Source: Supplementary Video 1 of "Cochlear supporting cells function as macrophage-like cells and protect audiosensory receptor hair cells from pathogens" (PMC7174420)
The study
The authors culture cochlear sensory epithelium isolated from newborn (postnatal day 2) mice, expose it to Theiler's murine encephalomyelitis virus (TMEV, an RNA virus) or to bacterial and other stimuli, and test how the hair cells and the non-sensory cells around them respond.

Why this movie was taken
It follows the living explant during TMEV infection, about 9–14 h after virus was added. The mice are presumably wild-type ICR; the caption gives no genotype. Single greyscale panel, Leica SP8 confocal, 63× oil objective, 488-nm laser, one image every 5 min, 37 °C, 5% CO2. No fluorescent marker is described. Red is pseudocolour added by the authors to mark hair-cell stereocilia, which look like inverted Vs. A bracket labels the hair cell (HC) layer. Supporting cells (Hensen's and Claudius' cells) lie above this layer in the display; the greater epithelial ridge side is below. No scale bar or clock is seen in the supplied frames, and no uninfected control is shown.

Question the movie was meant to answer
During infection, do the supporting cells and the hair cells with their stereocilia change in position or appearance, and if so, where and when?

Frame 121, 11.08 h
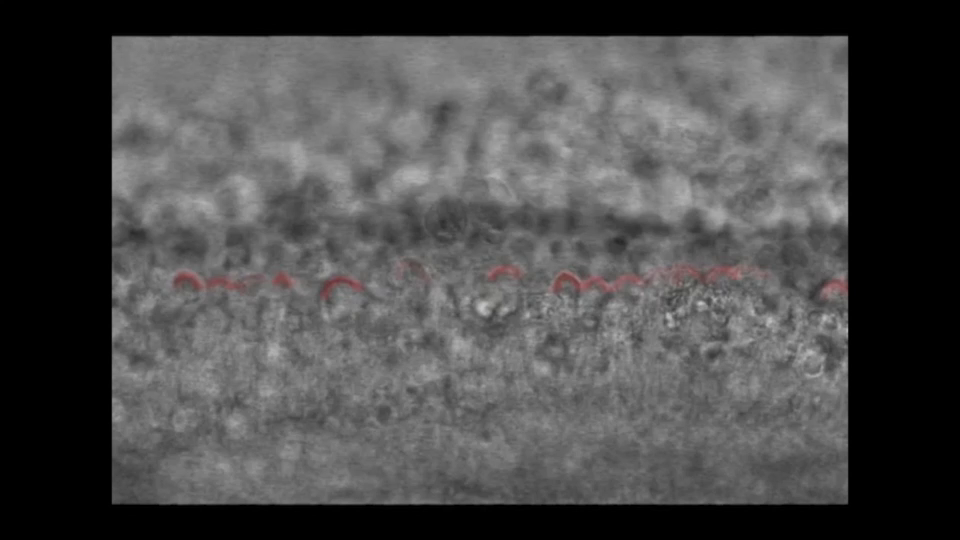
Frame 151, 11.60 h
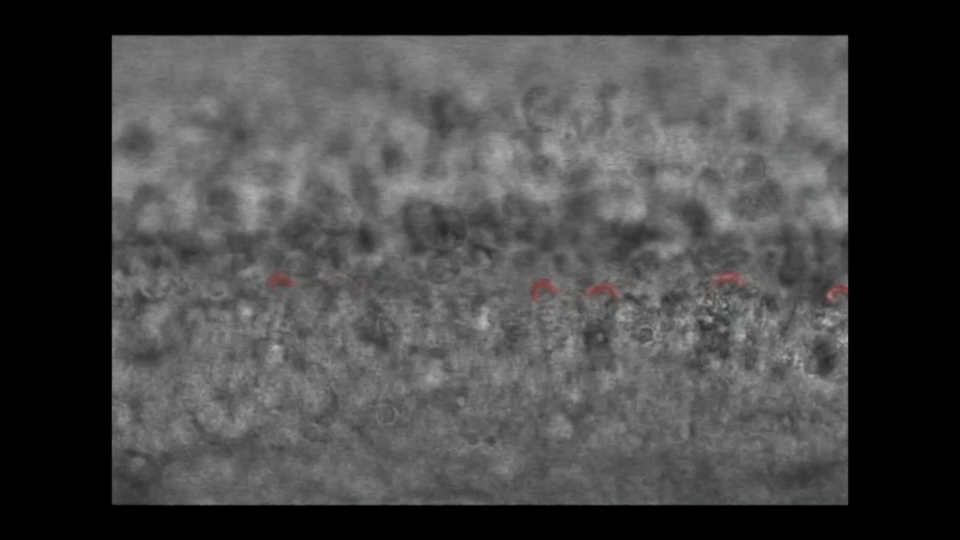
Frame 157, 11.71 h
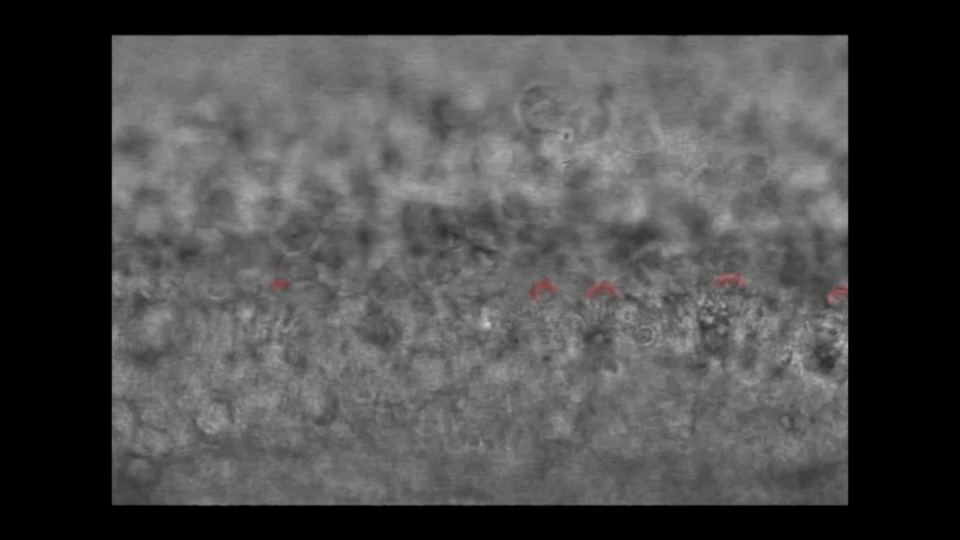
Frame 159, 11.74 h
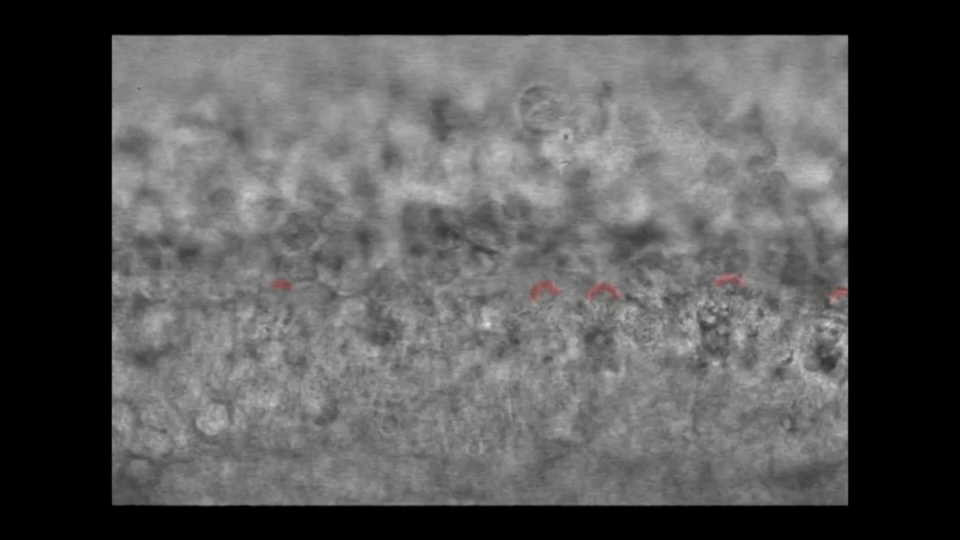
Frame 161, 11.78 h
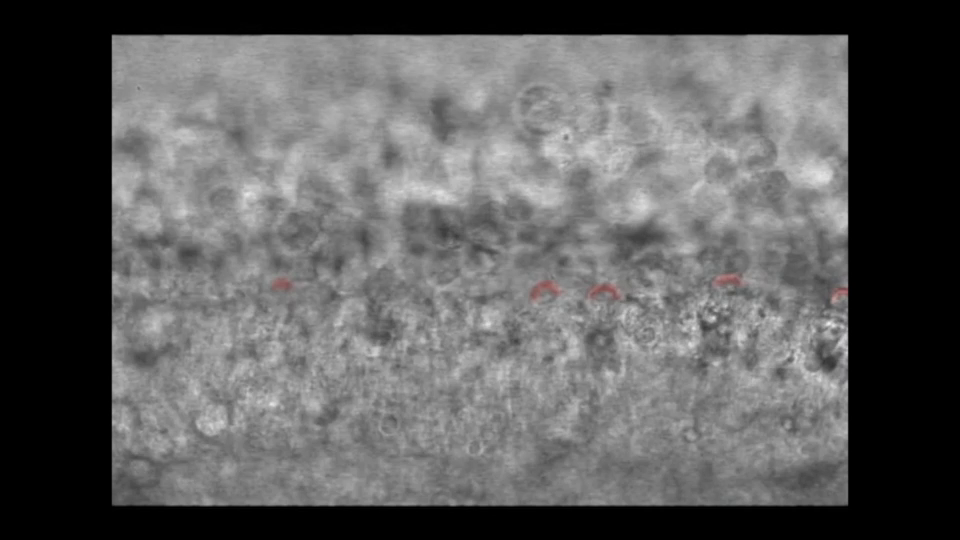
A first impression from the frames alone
Bundles vanish as a mosaic, leaving isolated survivors between lost neighbours. Seen: the row does not fade as one sweep. From about 10.84 h gaps open at separate sites, and by 11.6 h single arcs remain with both immediate neighbours untraced. These survivors then drop out one at a time until 12.44 h. Inference: a simple defocus or tilt should affect adjacent bundles similarly, so the pattern hints at cell-by-cell covering, disorder or damage. The tracing is manual and could select only the clearest bundles.

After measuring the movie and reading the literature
Patchy vanishing is in tracing, not proven bundles
Red arcs painted by the authors on the hair-cell row of one infected explant disappear in a patchy order, but the painting is repeatedly lost and redrawn, and fixed samples in the same paper still show ordered rows of bundles at 12 and 16 hours, so the movie does not show hair cells losing bundles one by one.

The tests that would settle this cannot be run: there are no untraced images, no z-stack, no hair-cell reporter, no mock control and only one traced explant. What can be checked is the red paint that the authors laid over the row of hair cells.

The paint does vanish in patches. Painted columns fall from 542 at 10.88 h to 138 at 11.60 h, when 5 separate arcs remain, and the last fades near 12.4 h. Neighbouring sites lose paint no more alike than shuffled sites do (p=0.20).

The step from paint to surviving bundles is weak. Paint is repeatedly lost and regained at the same sites: 38 losses and 38 gains before 10.84 h, then 20 and 10 while the mosaic forms. Other thresholds keep this pattern. Of the 5 late arcs, only 1 is robustly painted in place since before 10.84 h; 2 first appear in place near 11.3-11.4 h in 11 of 12 settings each, and 2 depend on settings. So most late arcs are not shown to be old bundles outlasting their neighbours.

The same paper's fixed tissue argues against complete bundle loss by 12.4 h. Figure 3 shows ordered phalloidin rows at 12 h, and at 16 h ordered rows and a continuous row of Myo7a-positive inner hair cells. Methods place hair-cell death at 16-21 h. Other images pull the other way: SEM at 9 h has disordered bundles, and few remain at 19-21 h. These are different explants.

Why do arcs fade? My best reading is tracing of visible edges while tissue height, focal plane and some cell tops change. With paint masked, detail falls in the arc band and rises among supporting cells. Yet the ridge side stays sharp, and on the right detail below the arcs is nearly steady (62 to 60) while traced sites drop from 6 to 2. Simple defocus therefore does not explain everything. Roughly 16 of 44 unblinded crops show rounded rims over a body, so bulging tops are seen at some sites only, and normal bundles can also look arched. Whether those bulges are hair-cell blebs is untested, as is contact by migrating cells, the authors' proposed cause.

Verdict: patchy loss of tracing is seen in one movie; mosaic bundle loss or damage is not supported. Video 2 cannot test it. A known drug effect shows that bundle collapse need not mean hair-cell death. What remains new beyond the source is only the order in which painted arcs disappear.

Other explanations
The first two can overlap with the best explanation. (1) Individual bulging or collapse of cell tops, without proven bundle loss: about 45% as a contributor. For: a bright bulging cell gains a painted arc at 10.56-10.60 h at x=340, and domes change one by one. Against: only about 16 of 44 crops are clear domes; cell type unknown.
(2) Covering by migrating supporting cells: about 30% as a contributor. For: round cells sharpen above the row; Fig 3a at 12 h shows such cells over a dim outer-hair-cell region. Against: several arcs fade without a sharp cell at the arc. Contact was not scored blind.
(3) True cell-by-cell bundle loss or hair-cell death as main cause: about 15%. For: few deformed bundles remain in SEM at 19 and 21 h, and Fig 3a at 19 h shows only a small group of bundles; outer bundles are already disordered and inner positions look like empty frames in SEM at 9 h; right-side arcs vanish with little blur. Against: ordered rows at 12 and 16 h, Methods place death at 16-21 h. These are other explants and spread of infection may differ.
(4) Uniform defocus or lateral drift alone: under 10%. Steps are at most 1.1 px, total about 4.7 and 7.5 px, ridge side stays sharp.

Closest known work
Nearest: PMC7174420 (source, opened): already claims loss of the red arcs and shows isolated late bundles in fixed tissue; lacks the order in which arcs go and any mosaic claim. All that is left as new is that patchy order of paint. PMC4321040 (opened, passages): staurosporine collapses hair bundles and lifts the apical membrane without hair-cell death in early postnatal cultures; same caution that bundle loss is not death; drug, no virus. PMC8472928 (opened, passages): Zika in mouse cochlear explants; passages read concern which cells are infected, not stepwise bundle loss. PMC12364911 (opened, passages): gentamicin and membrane lipid exposure at hair-cell tops; no mosaic loss in passages read. PMC5338920 (abstract only): supporting cells engulf hair cells in adult utricle.

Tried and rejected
Left-to-right sweep: rho 0.12, right-half excess p=0.07. First focus measure included painted edges in the arc band; replaced by a paint-masked blue-channel measure, which still falls but less cleanly. First continuity count of 4 of 5 recent arcs depended on settings; narrowed. First claim that most clear arcs are dome rims narrowed to about 16 of 44 crops. Arc template too weak (an earlier run stopped on a missing frame). Circular-shift test of sharpness against tracing: 1 of 23 shifts as high, rank 0.56 against 0.47, suggestive only. Brightness jumps at f79, f159, f161, f181, f289 do not match the main losses. The file has about 119 distinct picture states, from about 60 time points expected at 5-min spacing, so nearby frames are not independent.

